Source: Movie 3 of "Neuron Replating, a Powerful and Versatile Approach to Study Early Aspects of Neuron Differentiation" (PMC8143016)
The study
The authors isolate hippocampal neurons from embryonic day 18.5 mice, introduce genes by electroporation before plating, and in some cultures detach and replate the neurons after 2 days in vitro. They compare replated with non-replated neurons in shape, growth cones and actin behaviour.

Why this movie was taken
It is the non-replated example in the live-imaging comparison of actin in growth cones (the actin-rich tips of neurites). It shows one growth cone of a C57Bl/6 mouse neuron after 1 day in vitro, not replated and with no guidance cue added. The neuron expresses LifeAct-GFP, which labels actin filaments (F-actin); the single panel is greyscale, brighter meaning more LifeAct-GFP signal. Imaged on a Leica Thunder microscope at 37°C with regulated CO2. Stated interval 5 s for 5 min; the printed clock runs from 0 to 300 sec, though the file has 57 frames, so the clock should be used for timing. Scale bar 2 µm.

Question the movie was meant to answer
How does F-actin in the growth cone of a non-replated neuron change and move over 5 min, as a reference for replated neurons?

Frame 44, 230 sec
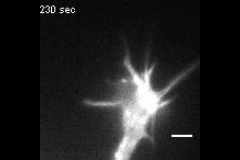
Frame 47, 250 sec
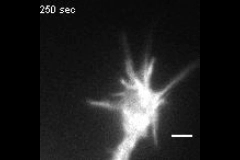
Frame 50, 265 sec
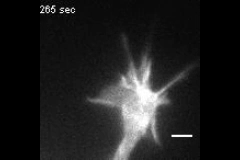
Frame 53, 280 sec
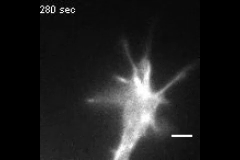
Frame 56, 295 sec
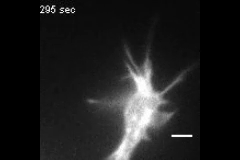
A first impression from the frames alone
The strand left by the collapsed lobe becomes the rear strut of the next veil. Seen: after the strand stops shortening, a web spreads outward along it by 260 sec and bulges convex by 265 sec, with the strand tip almost stationary. Inference: a failed protrusion leaves an anchored bundle that biases where the next veil forms, a short-term structural memory lasting over a minute. The background does not explain why protrusion returns to this flank without a guidance cue.

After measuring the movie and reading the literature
A new veil fills beside a leftover strand
In one nerve-cell growth cone, a spike left when a flap of membrane folded away later formed the rear edge of a smaller, short-lived flap, but this single event does not show that the spike caused the flap to form there.

What the movie cannot show comes first: whether the leftover strand causes the next veil. That needs many cones compared with shuffled positions, or cutting the strand. The one test available, return of protrusion to the same angle, has a weak peak near 142 s from a single event pair in this movie and no peak in Movie 4. A clean repeat was seen in 0 of 3 other movies.

The event itself is real, once in one cone. After the long left-hand lobe folds down into a bright strand (about 180 s), the strand's tip moves inward by about 2.3 µm and then stops; from 250 to 300 s it stays within 1-2 pixels at every threshold used. Between 255 and 270 s a thin actin web fills the angle between the strand and the apical spikes, from base to tip and mainly on the front side. The strand is then the rear border of the new veil, as the first reader said. This holds only for a while: the base behind the strand brightens slightly, and from 285 s the remaining haze is brighter behind the strand than in front. The veil blurs after 275 s and the strand's shaft dims.

Several things weaken the memory reading. The flank carried filopodia before the lobe existed, at 0 s and at 95-105 s. The lobe also filled the space between a lower filopodium and an upper spike, and a veil at lower right (275-300 s) grew beside a filopodium that no lobe left behind; so two other veils in this cone needed no remnant. A fainter web filled the same angle at about 210-230 s. Just before the veil grew, another spike swept rearward at roughly 3.7 µm/min until it could not be resolved from the strand, so lateral transport may help bring actin there.

The simplest account is an active flank on which veils fill between filopodia, the leftover strand serving as one of them: about 65%. I put strand-based memory at about 12-15%. Adhesion of the strand is inferred from its still tip; no marker was imaged.

The source paper's text does not discuss the event, but its Figure 4E kymograph runs along this flank and plots the lobe, a streak in the strand interval and the later protrusion. The nearest paper opened reports cyclic protrusion of growth-cone lamellipodia (PMC4713067); others cover lamellipodia cycling beside filopodia and lateral bundle drift and fusion. What is left as new is one description, not a rule. Two relevant classics could not be opened.

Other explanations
1. Structural memory (the first reader's reading): the remnant bundle biases the next veil's site; about 15%. For: same angle, strand persists, fill mainly one-sided (1 event). Against: filopodia on this flank before the lobe; 2 other veils in the cone without a lobe remnant; strand dims; fainter web already at 210-230 s. Angular autocorrelation of protrusion gain in this movie peaks at 0.28 near 142 s (highest rotated control 0.20 at that lag, up to 0.26 at nearby lags); it is one event pair with the lag chosen after looking, and Movie 4 has no peak.
2. Persistently active flank, from cone shape, substrate or local signalling, with the strand a passenger; overlaps with the best explanation. For: filopodium at this site at 0 s, its tip within about 0.2 µm of the final strand tip at most thresholds, though up to 1.4 µm apart at the two strictest; 43% of summed gain lies at 150-200°, mostly from the lobe.
3. Lateral rearward transport as sole cause, with spikes and web forming nearer the apex and sweeping back; about 10%, likely a contributor. For: diagonal bands in both episodes.
4. Focus or lifting artefact: under 5% for web appearance (sharp and convex at 265 s), but plausible for the blurred fading after 275 s.
The rest is unassigned.

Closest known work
NEAREST OPENED: PMC4713067 (passages): DRG growth-cone lamellipodia protrude and retract cyclically, mean period 86.5 s, and also lift axially. Same: repeated protrusion at one place without a cue. Differs: in the passages read, no tracking of a leftover strand; here lobe and veil are about 130-150 s apart.
PMC4167701 (passages): in fibroblasts, lamellipodia cycle beside filopodia and overrun adherent shafts; filopodia lacking stable attachment bend, move along the edge and fuse with neighbours. Differs: the effect tested is veil on adhesion, not strand on next veil.
PMC7296148 (passages): lateral drift and zipper-like fusion of actin bundles, driven mainly by lamellipodial flow; cites Oldenbourg 2000 in Aplysia growth cones. Same: the spike sweep. Differs: no veil site.
PMC2639383 (passages): Arp2/3 spots occur in filopodia, including at previously retracted edges, but did not become larger areas of protrusion; a caution against the memory reading.
PMC3012734 (passages): LifeAct growth-cone filopodia stabilised by substrate lines, others unstable and sweeping.
PMC4493769 (passages): review in which mature adhesions act as sites of actin polymerisation leading to veil protrusion.
LEFT AS NEW: one description of a lobe remnant serving as the border of the next veil; no rule or cause.
Not opened: Mongiu 2007 (veil motility, cited) and Oldenbourg 2000 (PMC1300720, not in collection). Recalled only, not tested: classic work on veils advancing between filopodia, and fibroblast work in which actin bundles direct lamellipodium initiation (not found).

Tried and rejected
Angular autocorrelation of protrusion gain against rotated controls in Movies 3 and 4: weak peak in Movie 3 from one event pair, none in Movie 4; not accepted as evidence. Drift as the cause of the fixed tip: rejected. Saturation, bleaching or frame splicing as the cause of the web: rejected. Movie 1 as a repeat: not accepted because bleaching recovery changes visibility. Not run: a shuffled strand-to-veil test across cones (too few events), ablation and inhibitor tests (need new experiments).

